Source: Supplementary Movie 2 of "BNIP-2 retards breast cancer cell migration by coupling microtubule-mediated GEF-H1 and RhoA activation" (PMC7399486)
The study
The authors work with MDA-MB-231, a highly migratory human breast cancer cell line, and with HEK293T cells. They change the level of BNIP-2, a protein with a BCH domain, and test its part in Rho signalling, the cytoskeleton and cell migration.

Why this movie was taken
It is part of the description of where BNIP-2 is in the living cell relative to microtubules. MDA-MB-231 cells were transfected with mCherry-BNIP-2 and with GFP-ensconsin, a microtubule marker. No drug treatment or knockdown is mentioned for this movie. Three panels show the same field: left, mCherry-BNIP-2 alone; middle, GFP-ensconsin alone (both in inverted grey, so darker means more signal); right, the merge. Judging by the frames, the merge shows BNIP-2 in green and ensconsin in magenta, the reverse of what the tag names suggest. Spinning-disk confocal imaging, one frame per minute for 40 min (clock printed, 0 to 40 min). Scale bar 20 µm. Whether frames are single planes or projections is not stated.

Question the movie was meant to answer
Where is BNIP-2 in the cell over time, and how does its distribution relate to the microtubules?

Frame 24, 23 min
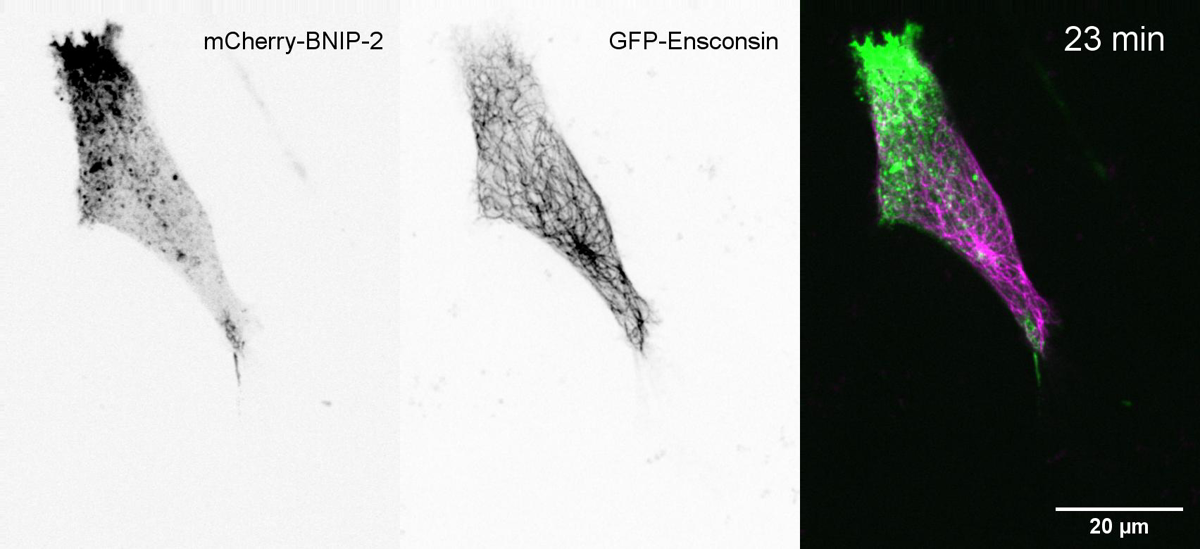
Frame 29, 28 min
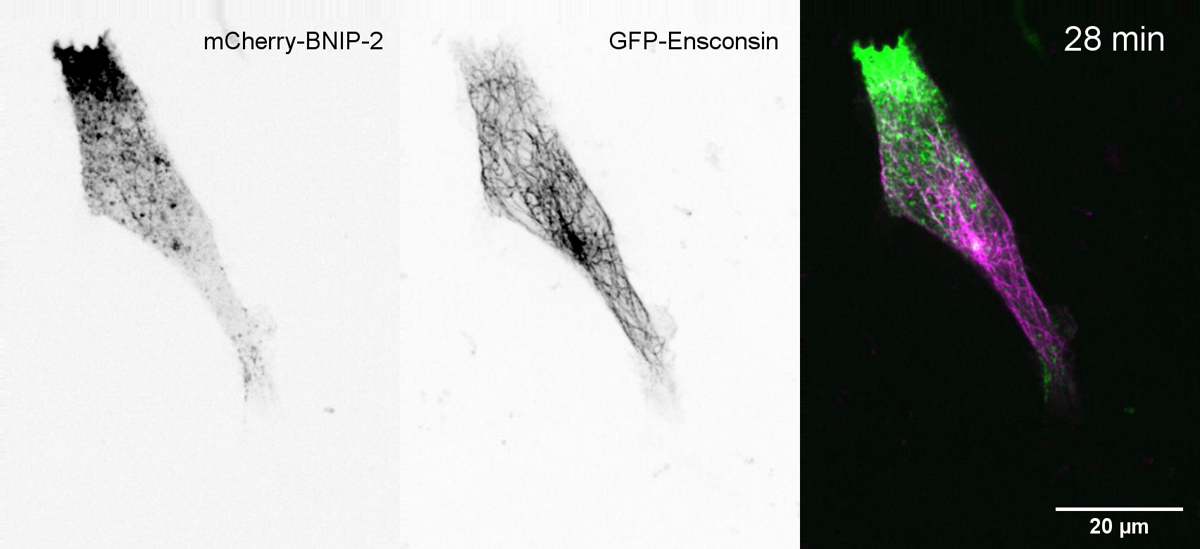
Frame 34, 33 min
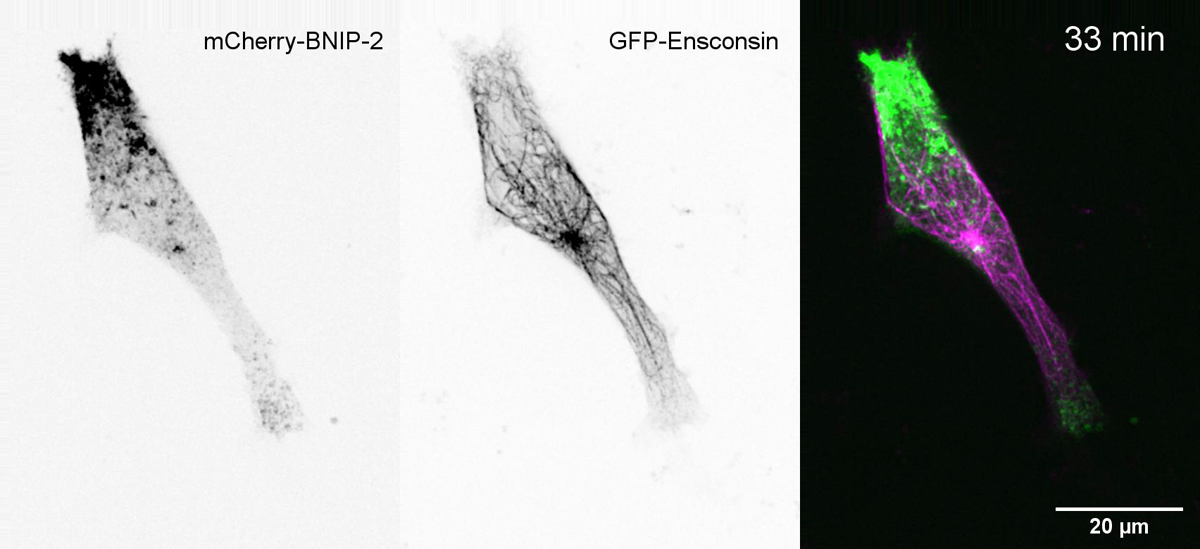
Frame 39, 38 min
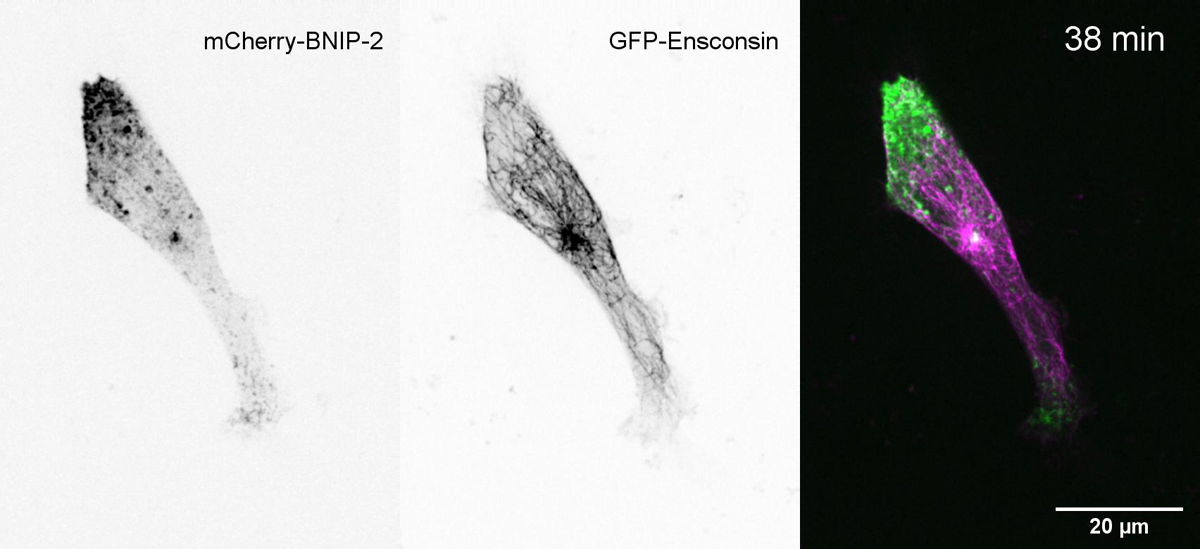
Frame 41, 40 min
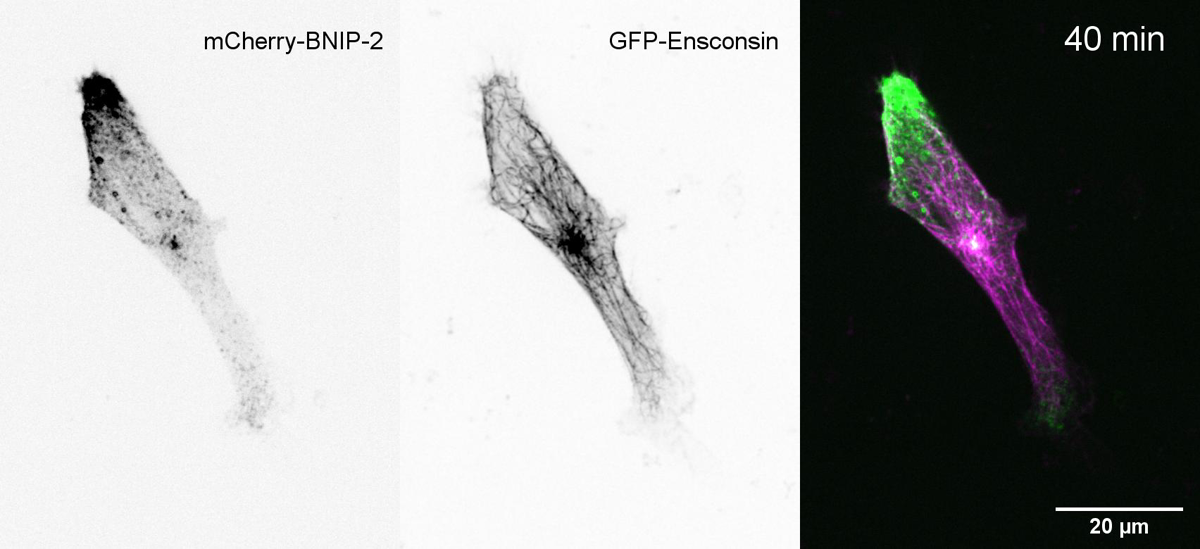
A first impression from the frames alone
The cell exchanges front and rear, but the main BNIP-2 pool stays at its original end and so becomes a pool at a retracting rear. Seen: the BNIP-2-poor tail stops retracting and respreads from about 24 min. The BNIP-2-rich end withdraws about 10 µm from 34 min, and its BNIP-2 never transfers in bulk to the new pad. Inference: BNIP-2 marks a lasting cell end, not the current leading edge, and could prime that end for Rho-driven contraction. BCH-domain proteins bind Rho regulators, and microtubules are known to hold the RhoGEF GEF-H1. Thickening of a collapsing end, or chance in a single overexpressing cell, could look the same.

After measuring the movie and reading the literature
BNIP-2 stays put when cell ends swap roles
In one breast cancer cell, a shrinking tail re-spread for a few minutes and the opposite, BNIP-2-rich end then pulled back with its BNIP-2 still in it, but only one of the cell's three withdrawals happened at a BNIP-2-rich place, so BNIP-2 does not mark the end that will retract.

What cannot be tested comes first: with no Rho, myosin, GEF-H1 or volume signal and one cell, the movie cannot show that BNIP-2 causes an end to contract. The one test available came out against it.

The cell is a long spindle with BNIP-2 puncta packed at one broad end. The movie has been stabilised, so background particles slide by up to 4.8 µm along the cell, and before 14 min the two colours are misaligned by up to about 5 µm. Early overlap in the merge is therefore unsafe. After correction the exchange is real: the BNIP-2-poor tail shortens by 27 µm until 25 min and re-spreads by 10 µm by 33 min; then the BNIP-2-rich end withdraws by 9.9 µm from 33 to 38 min. Four thresholds and the GFP panel, corrected with its own particle, agree. The exchange is partial, and both ends are nearly still by 40 min.

BNIP-2 does not move over in bulk: the rich third holds 61% at 24 min and 74% at 37 min, the last 10 µm of the new pad 3-5%; capping bright pixels keeps the trend. Some BNIP-2 does enter the re-spread region, 2.0 to 7.7%, at about one third of the mean density.

Does BNIP-2 mark what withdraws? Of three withdrawals, one was BNIP-2-rich at the time. The tail was poor. A side lobe was rich until 14 min, emptied within about 6 min while still extended, and only then shrank. The single re-spreading followed a small BNIP-2 cluster at the tail tip. So the pool is not simply immobile, and it had itself built up in the first 14 min. 'Lasting cell end' holds for this pool from about 14 to 40 min, no wider.

The best reading, about 50%, is a cargo pool that stays and is carried inwards when its end lets go; why it stays and why the end lets go are untested. Thickness, light damage and steady delivery remain open; signal drops 27% during the withdrawal.

The paper uses the movie only to show BNIP-2 on microtubules. Its Fig. 4A, endogenous protein in a fixed cell, shows no end pool, so overexpression may create it. The nearest published case is Lfc/GEF-H1 gathering in retracting protrusions. What is left as new is one partial exchange in one cell: a low-interest case and a caution about reading the merge.

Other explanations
1. BNIP-2 primes an end for RhoA contraction (about 8%). For: scaffolds RhoA and GEF-H1. Against: 1 of 3 withdrawals fits; the rich end held for about 34 min; the lobe emptied before it shrank; fig. S4 legend says excess BNIP-2 may inhibit RhoA. Needs a Rho readout; none exists.
2. Thickness is the main cause of the enrichment (about 22%). For: no volume marker; endogenous BNIP-2 in Fig. 4A looks densest over the thick body; ensconsin in the tip rises 32 to 55 units from 23 to 40 min. Against: the pool is punctate and present before withdrawal, where GFP is faint; does not explain the tail-tip cluster, where the local floor does not rise.
3. Light damage or another disturbance at 34 min (about 10%): signal falls 27% in the same minutes, both ends then nearly stop; no control cell.
4. BNIP-2 is exchanging quickly and the end keeps attracting it, so 'stays' is a steady state (about 8%). For: lobe emptied in about 6 min. No bleaching-recovery data for BNIP-2.
5. Stabilisation artefact (about 2%): correction enlarges the withdrawal and the GFP panel agrees.

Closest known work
Nearest opened: PMC7265309, dendritic cells. The Rho activator Lfc (GEF-H1) gathers in trailing edges and retracting protrusions, with repolarisation. Same: a microtubule- and Rho-linked protein at a withdrawing end. Differs: Lfc accumulates at sites of retraction and was tested functionally in many cells; here BNIP-2 was there while the end held, in one cell. 
PMC7399486 (source, opened): BNIP-2/GEF-H1/RhoA scaffold and kinesin binding; no end exchange.
PMC9631078 (opened): BNIP-2 at protrusions of H9c2 cells, and cites this in epithelial cells; fixed cells.
PMC11378911 (opened in part): Rho active in retractions, absent from protrusions, of endothelial cells; no BNIP-2.
PMC12113259 (opened in part): one RhoA GEF drives retraction or protrusion by concentration; location alone gives no sign.
PMC8595366 (abstract only): rear of strongly polarised neutrophil-like cells resists reversal.
Left as new: only that a tagged BNIP-2 pool outlasted one partial exchange of ends, in 1 cell.

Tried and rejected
Segmentation from both panels: rejected, panels are misaligned. Displayed-frame positions: rejected, stabilisation. Whole-field registration of GFP debris failed; single-particle tracking worked. BNIP-2/ensconsin ratio as volume correction: rejected, ensconsin marks microtubules. Local 10th-percentile floor: not usable at the crowded rich end. Absolute density change in withdrawal: not interpretable (saturation, signal loss). My draft claim that the pool is slow to redistribute: narrowed after the side-lobe test. My draft reading of Fig. 4A as dense at the broad end: withdrawn. The lobe measurement is a 4 µm band in a fixed window and its area changes with the outline; a check shows the emptying by eye. No duplicate frames.

